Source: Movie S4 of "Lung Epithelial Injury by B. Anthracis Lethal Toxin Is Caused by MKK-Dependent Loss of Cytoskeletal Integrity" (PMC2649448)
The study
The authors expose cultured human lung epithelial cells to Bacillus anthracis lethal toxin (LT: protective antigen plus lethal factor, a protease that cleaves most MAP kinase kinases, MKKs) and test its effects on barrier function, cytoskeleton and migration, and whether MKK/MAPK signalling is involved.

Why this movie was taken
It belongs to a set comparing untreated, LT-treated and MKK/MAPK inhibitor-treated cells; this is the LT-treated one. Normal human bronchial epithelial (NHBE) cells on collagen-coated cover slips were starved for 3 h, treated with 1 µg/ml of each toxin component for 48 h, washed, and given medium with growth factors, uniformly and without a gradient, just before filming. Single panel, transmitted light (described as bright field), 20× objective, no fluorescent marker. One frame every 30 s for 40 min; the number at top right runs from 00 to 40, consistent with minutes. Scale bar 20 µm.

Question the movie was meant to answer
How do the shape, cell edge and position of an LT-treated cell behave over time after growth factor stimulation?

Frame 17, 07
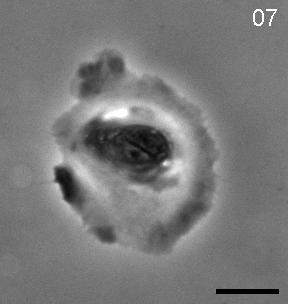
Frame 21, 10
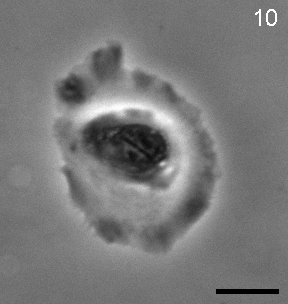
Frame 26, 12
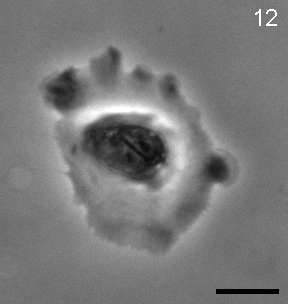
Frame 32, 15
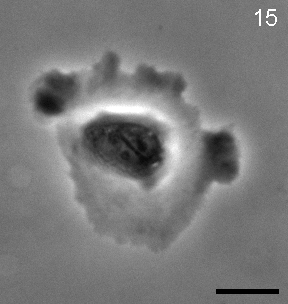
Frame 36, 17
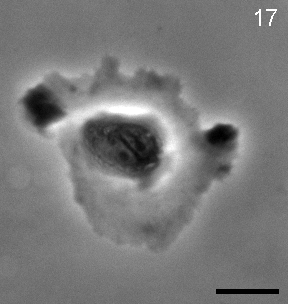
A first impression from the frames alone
Dense protrusions on several sides of the cell mostly travel the same way round (counterclockwise as displayed), after an early phase running the other way. Seen in frames: the notes follow one travelling ruffle, but other tracks share its handedness. The fan at the end of the broad margin slides round toward the former notch (frames 17-52). The flank ruffle thickens at its end nearer the broad margin (28-36). Activity at the far end of the broad margin (43-48) passes across the top (49-60) to the fan site (63-71), very roughly 35 µm of arc in about 12-14 min. The flank lobe's patch moves from the former notch side to the lower margin (48-68), and a lower-margin patch moves up toward the right flank (43-74). In frames 1-12 both the notch lamellipodium and the right-flank dense patch shifted clockwise instead. Exceptions: the right-flank knob slips back (39-48) and the small ruffles on the broad margin stay put (23-35). Inference: instead of choosing unrelated sites, the edge may carry a circulating actin or signalling wave with a temporary handedness, so the lack of a stable front could be a rotating front. Lateral actin waves are known in other cells. A shared direction on opposite sides that reverses early is not explained by the background.

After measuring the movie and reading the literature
Toxin-treated cells' protrusions run sideways around the edge
In the three toxin-treated airway cells measured, some large protrusions slid sideways along the cell edge instead of only growing and shrinking in place; most went counterclockwise in this cell, but the direction was not shown to be more than chance and differed between cells.

First, what failed: a shared direction for the whole cell is not shown. Only five independent waves occur in this movie, four counterclockwise and one clockwise (p=0.125; p=0.062 if the two pieces of the fan are counted separately). The cause was not tested either: one untreated cell was measured and no rescued one.

A crawling cell needs one lasting front. The source paper says toxin-treated airway cells lose it and make 'randomly oriented, highly dynamic protrusions'. The first reader saw them moving round the cell in one direction, so I unwrapped the edge of all 81 frames into an angle-time map.

The sideways travel is real. The upper-left fan, right-flank ruffle, top shoulder and a late lower-right lobe each draw a continuous sloping track at 2.2-3.4 um/min, counterclockwise as displayed. Shuffling the frames removes all tracks, and neither the choice of centre nor nuclear rotation explains them. But at frames 39-50 one site sends an arm each way. Two supporting tracks fail: the lower-left patch fades and another appears nearby, and the lower-margin patch stays put. The early opposite phase is mainly one lamellipodium filling the notch.

Travel also appears in the two other toxin-treated cells opened and in the triple-inhibitor cell, so in 4 of 4, well above shuffled data. Direction does not repeat: S10 leans clockwise (6 of 8 tracks, p=0.07), S2 (6 v 4) and S5 (4 v 5) are mixed. The untreated cell gave no track except one at the lowest threshold and formed a broad stable front. The single-inhibitor cell was not traced well enough to count.

The best reading is the known lateral protrusion wave. Spreading cells show waves round their circumference, and a described edge state has bulges that split and travel sideways in different directions, attributed to excitable dynamics. That actin or Rho-family signalling carries the wave here is inference. The paper's pulldown shows raised active Cdc42 but not Rac1, which does not favour a simple Rac1 story.

Figures 4 and 5 show stills of these movies and Figure 3 fixed cells; none follows the edge in time. What remains new is small: in these treated cells, 'randomly oriented' protrusions include orderly sideways motion. Kymographs of many untreated, treated and rescued cells, counting wave direction per cell, would test both cause and handedness.

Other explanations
(1) A real cell-wide rotating state, handedness set in each cell (about 15%). For: 4 of 5 waves in S4, including opposite sides; S10 CW 173 v CCW 26 um (p=0.07). Against: neither passes 0.05, S4 splits both ways, S2 and S5 mixed. Needs longer movies of many cells; cannot be run here.
(2) Fixed molecular or optical chirality (<3%). Against: S4 and S10 lean opposite ways. Cell type and optics could differ between them.
(3) Tracing, drift or rigid rotation (<3%). Against: centre shifts, thresholds, nuclear texture and direct view.
(4) Separate sites appearing in sequence. False for the fan, flank and top tracks; likely true for the two lower-side patches.
(5) An early reversal of a wave. Less likely than the notch simply filling: one event, no clear counterpart.
(6) Ordinary behaviour of these cells after growth factors, not LT-specific. Not excluded: one untreated cell measured.

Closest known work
Nearest opened: PMC3914813 (Formation of Transient Lamellipodia; passages). Its introduction says a variety of spreading cells show lateral waves round their circumference (citing Doebereiner 2006) and that Machacek and Danuser describe 'random bulges splitting and traveling along the leading edge of a lamellipodium laterally in different directions' (V-state), identified with excitable dynamics; it expects excitability to give a wave circling the periphery. Same: lateral travel, splitting, both directions. Left as new: only that it is seen in LT- and triple-inhibitor-treated airway cells. The two primary papers were not opened.
Abstracts only: PMC3305346 (shape waves in Dictyostelium), PMC6799977 (model of waves and migration modes), PMC5902610 (growth-factor-induced dorsal ruffle waves). PMC3542403 was unavailable. One lethal-toxin cytoskeleton search found no report of LT-induced edge waves.

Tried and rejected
A threshold outline followed the phase halo and a first edge path cut through faint lower lamella; replaced in a check. First outlines of S3 and S6 failed; redone, but S6 keeps errors at its lower side, so its 3 CW tracks (43 um) are not relied on; if real they would be travel under MKK1/2 inhibitor alone. S5 has errors near 270 deg. S10 has false spikes where a floating particle touches the edge. Gaussian-surrogate p (0 of 300) was not used as proof of handedness because a few long waves inflate it. Frame shuffling tests continuity only, not direction. S3 edge speeds are lower (99th percentile 2.2 v 5.2 um/min in S4, contact sectors excluded); at 0.3 um/min S3 gives one CW track of 14 um, so slow small waves in untreated cells are not excluded. S2 tracks fall from 10 to 1 when the threshold rises from 0.5 to 1.0 um/min, as its slower apparent speed and uncertain scale bar would predict. The five-movie limit prevented testing the rescue movie S12.

